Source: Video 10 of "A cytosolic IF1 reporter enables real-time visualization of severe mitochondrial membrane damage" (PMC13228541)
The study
The authors injure the epidermis of living adult C. elegans, mostly with a UV laser, and film mitochondria. They test MAI-1, a worm relative of the ATP synthase inhibitor IF1 that lacks a mitochondrial targeting sequence, as a possible reporter of mitochondrial damage, and follow what becomes of injured mitochondria.

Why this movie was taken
It is part of the work on lysosomes after injury. The worm carries SCAV-3::GFP, which labels lysosomal membranes, and MAI-1::mKate2 expressed in the epidermis. The caption does not give the display colours; green is most likely SCAV-3 and magenta MAI-1. A membrane marker was chosen because acid inside lysosomes quenches GFP. Single spinning-disk confocal plane of an immobilised worm. The clock (apparently min:s) runs from -00:10, before the laser wound, to 40:00; 242 frames imply about 10 s per frame, although the caption says 10 frames per second. Scale bar 5 µm. The authors added a white arrowhead to mark an event of interest.

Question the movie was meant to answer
How do the MAI-1 signal and lysosomal membranes behave, in place and time relative to each other, after a laser wound?

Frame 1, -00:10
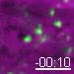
The adult worm's epidermis is mostly one large syncytium, hyp7, so mitochondria, lysosomes and cytosol share a continuous thin cytoplasm beneath the cuticle. IF1 proteins normally sit in the mitochondrial matrix, where they bind the F1 part of ATP synthase and stop it running backwards and burning ATP. MAI-1 lacks the import signal, so it should stay in the cytosol, separated from that target by intact mitochondrial membranes. If a laser wound breaches those membranes, MAI-1 could probably gain access and concentrate there; the experiment asks whether this happens and whether lysosomes, the cell's degradative compartments, then engage those sites.

Ten seconds before wounding, the tissue looks at rest. MAI-1::mKate2, taking the likely channel assignment, fills the cytoplasm as an uneven haze without strong clusters, as expected of a soluble protein; the darker patches are probably organelles that exclude it, or thinner cytoplasm. SCAV-3::GFP marks a few separate lysosomes, about 1 µm across, too small here for their membranes to resolve as rings. Several have a pale edge where both signals overlap, which may be slight organelle movement or channel offset rather than MAI-1 on lysosomes. Mitochondria carry no label, so their condition must be inferred.

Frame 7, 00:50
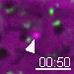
MAI-1 abruptly concentrates at one site, probably a mitochondrion whose membranes have just become permeable. The cytosolic haze shows no cluster there through 00:40; by 00:50 a compact focus about 1 µm across stands well above it. Appearance within one 10 s interval fits existing MAI-1 diffusing in and being captured, presumably by F1 ATP synthase, and is too fast for new synthesis. The site looked slightly darker than its surroundings beforehand, as an organelle excluding MAI-1 would, but that contrast is weak. Without a mitochondrial label, aggregation or arrival from another plane remains possible.

SCAV-3 is not detectable at this spot from 00:00 to 00:40 or on the focus at 00:50, so MAI-1 did not load onto visible lysosomal membrane. Lysosomes were close before the wound, however: one lay only about 0.6 µm from the future focus and vanished by 00:00, perhaps displaced or destroyed by the laser, or simply out of the single plane. Another, now about 1 µm away, shrinks and dims from 00:40. Rounded MAI-1-excluding voids also sharpen after wounding, possibly swollen organelles or a focus shift.

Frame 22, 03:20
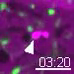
MAI-1 goes on accumulating at the first site, then at a second beside it, suggesting that membrane failure is local and staggered. The first focus brightens sharply by 01:10, then changes little, though display saturation may hide further loading. A faint second focus appears about 1.3 µm away at 01:40, brightens in place and is bridged to the first by about 02:50. Because the first does not shrink, splitting is unlikely; more probably a neighbouring mitochondrion, or another segment of the same one, became permeable about a minute later. The adjacent dark void stays unfilled, so MAI-1 does not enter every excluded space.

SCAV-3 still does not visibly coat either focus. The small lysosome beside the first persists to about 02:10, then fades, while another moves to within roughly 1.2 µm of its centre and becomes rounder and more distinct. That could be early recruitment, but lysosomes elsewhere also move, elongate or change brightness, so ordinary motility or focal change remains possible.

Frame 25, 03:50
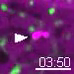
The MAI-1-loaded sites have settled into a stable state, while a lysosome stays next to them without visibly engaging. The two joined foci keep their positions and outline through 03:50, so MAI-1 is not obviously dispersing; it is probably retained by binding, presumably to exposed F1 ATP synthase. Further loading could still be masked by display saturation.

The small SCAV-3 lysosome lies almost against the first focus, its centre about 1.1 µm away. It shifts only about 0.2 µm closer and dims slightly, no more than lysosomes elsewhere, one of which moves about 0.5 µm. Its persistence is compatible with docking or tethering, but chance proximity remains possible, and SCAV-3 has not spread around the MAI-1 signal. A faint SCAV-3 spot now visible on the other side of the focus cannot be called a new arrival, because the authors' arrowhead previously covered that place; the repositioned arrowhead now partly hides the adjacent MAI-1-excluding void.

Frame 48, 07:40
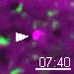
The two MAI-1-loaded sites now part ways: the first keeps its MAI-1 while the second loses part of its signal, so the stable state in my last note was temporary for the second. The second focus thins by 05:50 and fades sharply by 06:20, leaving a weak remnant and, by 07:40, a diffuse MAI-1 haze beside the first. MAI-1 may be escaping as that mitochondrial segment breaks down, or the segment may have tilted out of the plane or been drawn into the first focus. SCAV-3 does not visibly surround it beforehand, so lysosomal digestion is not shown.

The neighbouring lysosome makes the closest contact so far, but with the first focus. SCAV-3 appears on that focus's edge at 06:20 and by 06:30 forms one elongated strip along it, apparently continuous with the neighbour, whose separate body is no longer seen. By 06:40–06:50 the SCAV-3 has slid along the edge, and by 07:00 it lies about 1 µm from the focus's centre, while a spot reappears near the neighbour's old place. A lysosome or short tubule is therefore probably sampling the damaged site for about half a minute without enclosing it; the first focus loses no visible MAI-1.

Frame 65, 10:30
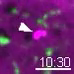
The second MAI-1-loaded site recovers. Its remnant brightens progressively from about 08:10, and by 10:00 it again forms a strong lobe joined to the first, now about 0.9 µm between centres rather than the earlier 1.2–1.3 µm. My suggestion that the segment was breaking down now looks less likely than tilt or movement out of the plane, which would also shorten the apparent spacing. Renewed loading is also possible, since the MAI-1 haze beside the first focus clears as the lobe strengthens, or a different, nearer segment may have become permeable. The first focus holds its MAI-1 throughout.

SCAV-3-bearing membranes next to this pair look increasingly tubular. By 09:10–09:30 a thin curved process reaches down to the edge of the recovering lobe; by 10:30 it stops just short of it, and a beaded, branched SCAV-3 chain extends toward a more distant lysosome. Epidermal lysosomes are known to form tubules in other settings, so this may be a dynamic tubule sampling the damaged site, though aligned vesicles would look similar. Contact remains partial: neither lobe is enclosed and MAI-1 is not visibly lost.

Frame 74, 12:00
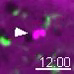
A lysosomal tubule now holds a more lasting contact with the second MAI-1-loaded site, which strengthens the case for tethering over chance passage. The branched SCAV-3 chain draws together by 11:00 into one process about 1.5 µm long, whose tip meets the edge of that lobe. At 11:30 it rounds into a short oval, apparently separate from its side arm, then stretches out again by 11:50, with its tip still at or very near the same edge at 12:00. Such reshaping within tens of seconds suits a flexible tubule, probably pulled by motors along the cytoskeleton, better than independent vesicles, although tilting through the plane could contribute.

Lysosomes away from the lobe are less constant: one on the opposite side lengthens by 10:50 and fades after 11:10, while a small spot near the first focus shows only at 11:00. Both lobes keep their shape and MAI-1, and SCAV-3 does not wrap them, so contact has not yet become visible engulfment or degradation.

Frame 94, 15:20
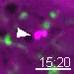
Two lysosomal tubules now act at the damaged pair: the one beside the second lobe breaks into rounder bodies, and another reaches in from a distant lysosome. The first becomes beaded by 12:30, and by 12:40 its near end has rounded up beside the second lobe with a clear gap to the far piece. The far piece moves away by 14:10; a tapered SCAV-3 strand then links the near body outward around 14:20–14:50, and by 15:20 a compact far body lies about 1.7 µm from it. The near body stays about 1.1–1.3 µm from the lobe's centre throughout. Fission with one product tethered would fit, but the returning strand shows that an apparent gap can hide or regain a connection.

From 13:20 to 14:20 a bright lysosome several micrometres away extends a thin SCAV-3 tubule that curves under the adjacent void, crosses the edge of the first lobe and seems to continue toward the near body. By 14:30 it has withdrawn to a short process. This minute-long contact, formed within about 10 s, looks like probing by a motor-driven tubule, although rising into the plane would also make it appear quickly.

Two lysosomes farther off converge by 14:10, possibly fusing, so remodelling is not specific to the injured site. Both lobes keep their MAI-1, and SCAV-3 still does not enclose them.

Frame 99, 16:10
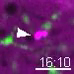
The damaged site and its lysosomal neighbour hold their arrangement, so this is sustained close association without visible uptake. The near SCAV-3 body stays about 1.1 µm from the second lobe, centre to centre, and becomes slightly broader and more diffuse by 16:10, which could be swelling, flattening or a small focal change. Its persistence while other lysosomes move modestly supports tethering, but does not prove it. Both lobes keep their outline and MAI-1, and SCAV-3 still does not surround them.

The far body dims but stays about 1.6 µm away, roughly in line with the near body and the lobe, and carries a faint tail pointing away from the damage. That alignment would suit a shared cytoskeletal track or a thin remaining tubule, so the fission I proposed remains unproven. Elsewhere, one lysosome elongates and drifts about 0.6 µm toward the site but remains nearly 3 µm away, and the bright lysosome changes shape while a thin SCAV-3 process beside it persists. Tubular remodelling is therefore still widespread, not confined to the damage.

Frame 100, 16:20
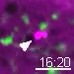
The tethered lysosome moves along the damaged mitochondrial pair rather than staying at one point. Within 10 s the near SCAV-3 body shifts about 0.6 µm toward the first lobe, ending above the junction of the two, and changes from broad and diffuse to compact and bright. It remains about 1.2 µm from the second lobe's centre, so it has slid along the site more than closed in on it. Motor-driven movement while still attached would fit, as would a freely moving lysosome. The sharper signal suggests rounding up or a move into the focal plane, so the swelling I considered at 16:10 is less likely.

The far SCAV-3 body stays put and loses its faint tail, widening the gap to about 2 µm. Such independent movement favours completed tubule fission, though a thin link could escape detection. Both lobes keep their MAI-1, with no SCAV-3 enclosure, and the adjacent void, now uncovered by the authors' arrowhead, still excludes MAI-1.

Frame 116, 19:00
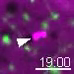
The lysosomal membranes beside the damaged pair still look partly connected, so my 16:20 reading of completed tubule fission now looks too firm. The near SCAV-3 body stays compact until about 17:40, then dims and lengthens, and by 18:30 a thin process reaches toward the far body, which by 19:00 is larger and brighter. Membrane could be passing along a fine tubule, or the structures may be tilting through the plane.

The near body still hovers about 1.3 µm from the second lobe's centre, without wrapping it. The MAI-1-loaded pair moves about 0.2–0.3 µm away and tilts slightly, but keeps its length and MAI-1, so it is shifting as one unit and is not visibly being digested.

On the first lobe's side, a faint SCAV-3 spot on a thin strand draws nearer between 17:10 and 18:10. A brighter one stands about 2 µm from that lobe at 19:00, but the repositioned arrowhead may simply have uncovered it. Farther off, the bright lysosome rounds up by 17:40, again showing that remodelling is widespread.

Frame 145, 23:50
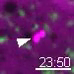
The damaged mitochondrial pair pivots toward its neighbouring lysosome, and a second lysosome later joins it, so contact grows closer but still falls short of engulfment. Between 19:00 and about 20:40 the MAI-1-loaded pair tilts, and the edge of its second lobe meets the near SCAV-3 body, their centres about 1 µm apart. They stay within about 1.2 µm through 23:00, which supports a tether that moves with the mitochondrion, though cytoplasmic flow could carry both. The lobes become rounder with a clearer waist, perhaps from swelling or partial separation, but keep their MAI-1.

The far body, faintly linked to the near one until about 20:40, loses that link, rounds up and brightens strongly at 21:00–22:00. It could have drawn in the connecting membrane, or moved into the plane. Both bodies dim afterwards, which focus alone could explain.

At 23:00 a thin SCAV-3 process appears above the junction of the lobes, and by 23:50 it is a compact body about 1.3 µm from the second lobe, now flanked on two sides. It could have been recruited or have risen into the plane. On the first lobe's side a SCAV-3 strand comes and goes, partly hidden by the arrowhead. The distant bright lysosome elongates, beads by 21:30 and becomes compact again, so reshaping remains widespread.

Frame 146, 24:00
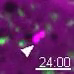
The lysosomes stay around the damaged pair, but their contacts loosen and shift, so this still looks like reversible sampling rather than engulfment. The near SCAV-3 body lengthens and moves about 0.4 µm in 10 s, leaving its centre roughly 1.4 µm from the second lobe. Any tether must therefore be slack or intermittent. The body that appeared at 23:50 stays about 1.3 µm away, so it was not just a one-frame flicker.

A faint trace possibly from SCAV-3 now overlaps the edge of the first lobe, where the authors' repositioned arrowhead points. It could be a new contact by a thin lysosomal process, but it is too weak in this single frame to count as one. A distinct SCAV-3 body about 2 µm from that lobe lies where the arrowhead stood before, so its arrival cannot be inferred.

Both lobes keep their MAI-1, and their waist is less distinct, which weakens my suggestion that they were separating.

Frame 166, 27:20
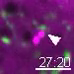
The lysosomes beside the damaged pair draw together into one body that settles against the end of the second MAI-1-loaded lobe, the closest lasting contact so far. At 24:30 the SCAV-3 body above the junction is part of a beaded strand, and by 25:10 it reaches down to the pair's edge. By 25:40 it and the near body almost meet over the second lobe. From 26:10 to 27:20 a compact, flattened SCAV-3 body lies over that lobe's tip, about 0.9 µm centre to centre, with a thin strand trailing away. The two may have fused, or one moved out of plane. Docking now looks more likely than the loose sampling I described at 24:00, but the SCAV-3 signal covers only one side.

On the first lobe's side, another lysosome stretches toward the damage at 24:30, then withdraws and fades, so that approach was transient.

Both lobes keep their MAI-1. Their waist sharpens again but their spacing barely changes, so separation remains unproven.

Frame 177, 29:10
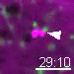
The damaged mitochondrial pair swings around its lysosome-contacting end, the strongest hint so far of a physical tether. SCAV-3 overlaps the tip of the second MAI-1-loaded lobe from 27:40 to 28:30 and remains as a compact body about 0.8 µm from its centre at 29:10. The second lobe barely moves, while the first swings about 0.9 µm, mostly after 28:50. The neighbouring void hardly shifts, so drift of the whole tissue is unlikely, but motors or local flow could turn the pair without a tether.

The thin SCAV-3 strand trailing from the contact becomes forked at 28:10. By 28:30 a separate compact body lies beyond it, and the pivot leaves this about 1.4 µm from the first lobe. Tubule fission would fit, but an undetected link remains possible. A larger, diffuse lysosome apparently travels about 2 µm past the pair between 28:30 and 28:50 without docking, unless the arrowhead had hidden a different one.

Both lobes keep their MAI-1, and SCAV-3 still does not enclose them.

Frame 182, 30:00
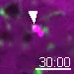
Lysosomal membrane now appears to overlap both ends of the damaged pair, moving from docking toward possible close engagement. From 29:20 the first lobe's facing edge turns paler, as overlapping SCAV-3 and MAI-1 signals would, and the separate SCAV-3 body near it is no longer distinct. The lobe itself swings about 0.7 µm toward where that body stood, so the mitochondrion probably moved onto the lysosome at least as much as the reverse; the authors' arrowhead now covers part of the body's former position. The overlap is one-sided, the lobe keeps its MAI-1, and uptake is not shown.

The pair keeps turning, by roughly 45°, and its first lobe jumps about 0.4 µm between 29:50 and 30:00. The other SCAV-3 body overlaps the second lobe's edge at 29:20 and stays about 0.8 µm from its centre, but now lies along the pair's flank. Both lobes shift, so the fixed pivot I described at 29:10 is less convincing; any tether is probably flexible.

About 2 µm away, a diffuse SCAV-3 patch gives way to a thin tubule nearly 3 µm long, by extension or by tilting into the plane.

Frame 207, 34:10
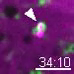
Lysosomal membrane now wraps the first MAI-1-loaded lobe, the first convincing sign of engulfment here. By 31:20 SCAV-3 signals gather on the lobe's void-facing side, while the body on the opposite flank moves off the second lobe and overlaps the first. By 32:50 elongated SCAV-3 structures flank the lobe, and by 34:10 SCAV-3 forms a nearly complete ring, about 1.4 µm across, around a MAI-1 core. The second lobe stays largely uncovered, so the long contact there did not predict where wrapping would occur.

The stepwise, two-sided approach suggests lysosomes or tubules spreading over the damaged segment and perhaps fusing, as in microautophagy. Fusion with an unlabelled autophagosome could also produce a SCAV-3 ring, and a single plane cannot distinguish an open cup from a sealed compartment. MAI-1 persists inside, so digestion is not shown.

A distant tubule beads and stretches toward the pair at 32:50, but is gone by 33:30 without visible contact.

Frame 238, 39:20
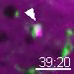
The first lobe stays inside lysosomal membrane throughout and then starts to lose MAI-1, the first possible sign of breakdown. From about 35:20 to 36:40 SCAV-3 covers the lobe without a clear hollow, as further closure of the wrap or a slice nearer its surface would look. A ring with a shallow centre returns at 37:00–37:30, but MAI-1 is now also slightly weaker in the middle, so a bright MAI-1 core is no longer distinct. The enclosure is therefore not a passing overlap.

From about 37:40 the lobe's MAI-1 declines steadily. Between 37:00 and 39:20 MAI-1 across the damaged pair falls by roughly a third and SCAV-3 by about a sixth, while the cytosolic MAI-1 haze hardly changes, so general bleaching is unlikely. Tilt out of the plane would lower both signals and could explain part of the loss; a sealed, digesting compartment could explain the rest. mKate2 tolerates moderate acidity, so its signal can outlast delivery to a lysosome.

The second lobe keeps strong MAI-1 on its outer side, while the flanking SCAV-3 body stretches from about 38:20 into a strip some 1.5 µm long, overlapping the pair's inner edge. Wrapping may be spreading to this segment, but it remains one-sided.

About 4 µm away, a lysosome extends a beaded tubule from about 37:20 that gains a rounded tip without approaching the damage, so tubulation is still not specific to it.

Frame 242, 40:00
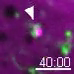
The wrapped first lobe continues to lose MAI-1 while the second lobe keeps a strong, compact core, so the two segments seem to be at different stages of lysosomal handling. Over these 40 s the first lobe's MAI-1 excess over the cytosol falls by about 40%, and the SCAV-3 overlapping it also falls, by about a fifth. The cytosolic haze and the nearby voids stay steady, so bleaching or a general focus shift is unlikely, but the shared dimming means that this lobe is probably also tilting or moving out of the plane. Early breakdown inside a lysosomal compartment would fit the larger loss of MAI-1, without being proved. Display saturation could still hide a decline in the second lobe. SCAV-3 lies only along the second lobe's inner flank, so wrapping has not visibly spread around it. The movie therefore ends with MAI-1 marking damage within a minute, lysosomal membrane enclosing part of it over half an hour later, and complete digestion not shown.

Away from the damage, one lysosome's tubule tip becomes a compact bead on a thin neck, without clear fission. Another lysosome's short process retracts by 39:40, then a curved one about 2 µm long appears by 40:00, so tubules remodel within tens of seconds throughout this region.

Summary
The epidermal syncytium keeps MAI-1, which lacks a mitochondrial import signal, in its cytosol, where it forms a diffuse haze before wounding (-00:10). By 00:50 MAI-1 concentrates in one focus, and from 01:40 in a second beside it. The likely explanation is that neighbouring mitochondrial segments became permeable one after the other and MAI-1 bound inside, presumably to F1 ATP synthase. Mitochondria are unlabelled here, but in another movie of the study MAI-1 fills TOMM-20-marked mitochondria within about 20 s of wounding. The second focus fades around 06:20 and recovers by 10:00.

Lysosomes marked by SCAV-3 move, form tubules and bead throughout the region. They touch the first lobe briefly at 06:20–06:50 and, by a long tubule, at 13:20–14:20; contacts with the second lobe last longer from 11:00, with close docking by 26:10–27:20, yet MAI-1 persists. The pair turns between 28:30 and 33:00, the first lobe swinging toward a SCAV-3 body. SCAV-3 gathers around that lobe from about 31:00 and nearly rings it by 34:10. Its MAI-1 declines from about 37:40 to 40:00, while the second lobe keeps a strong core. Lysosomal handling therefore appears slow, local and incomplete when the movie ends.

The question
The movie answers this partly. The order is clear at this site: MAI-1 concentrates within a minute of wounding (00:50), without detectable SCAV-3 on the focus, and near-complete SCAV-3 enclosure appears some 33 minutes later (34:10), with SCAV-3 still covering the lobe to the end. Between them, lysosomal contact is partial and changing (06:30, 10:30, 13:20, 16:20, 29:10). At 40:00 SCAV-3 overlaps the dulled lobe and flanks the MAI-1-rich one.

The movie does not show that the enclosure is sealed or that MAI-1 is digested. The steady cytosolic haze argues against bleaching, but SCAV-3 dims along with MAI-1 on the wrapped lobe, so movement out of plane probably contributes. The movie follows one site in one plane, without an unwounded comparison, and the channel assignment is inferred. Specific recruitment is likewise unproven, because lysosomes remodel everywhere.

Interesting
1. The lobe with the longest lysosomal contact was not the one wrapped; the first lobe had mainly brief contacts. Docking may therefore be insufficient, with a later local signal permitting engulfment. The lobes can be followed through the turn, but this is a single pair, so confidence is moderate. In another movie of the study the autophagosome protein LGG-1 collects on MAI-1-marked material within about 10 minutes, so this lobe may already have been inside an autophagosome. Volumetric imaging with LGG-1, ubiquitin and mitochondrial membrane markers, with and without autophagy genes, could separate direct lysosomal wrapping from autophagosome fusion.

2. The second lobe lost and regained MAI-1 (05:50–10:00), returning about 0.3 µm closer to the first. Binding or permeability might be reversible, but movement out of plane, or loading of a different segment, is at least as likely; confidence is low. Fast z-stacks with a matrix marker, plus bleaching of MAI-1 to measure exchange, would distinguish them.

3. The pair turned through more than 90° before the ring formed, with SCAV-3 at one end when it started (28:30–33:00). Lysosomal tethers or motors may reposition damaged segments. The turn is certain; its cause is not. Imaging microtubules and actin while acutely disrupting each, or impairing lysosome motility, could test this.

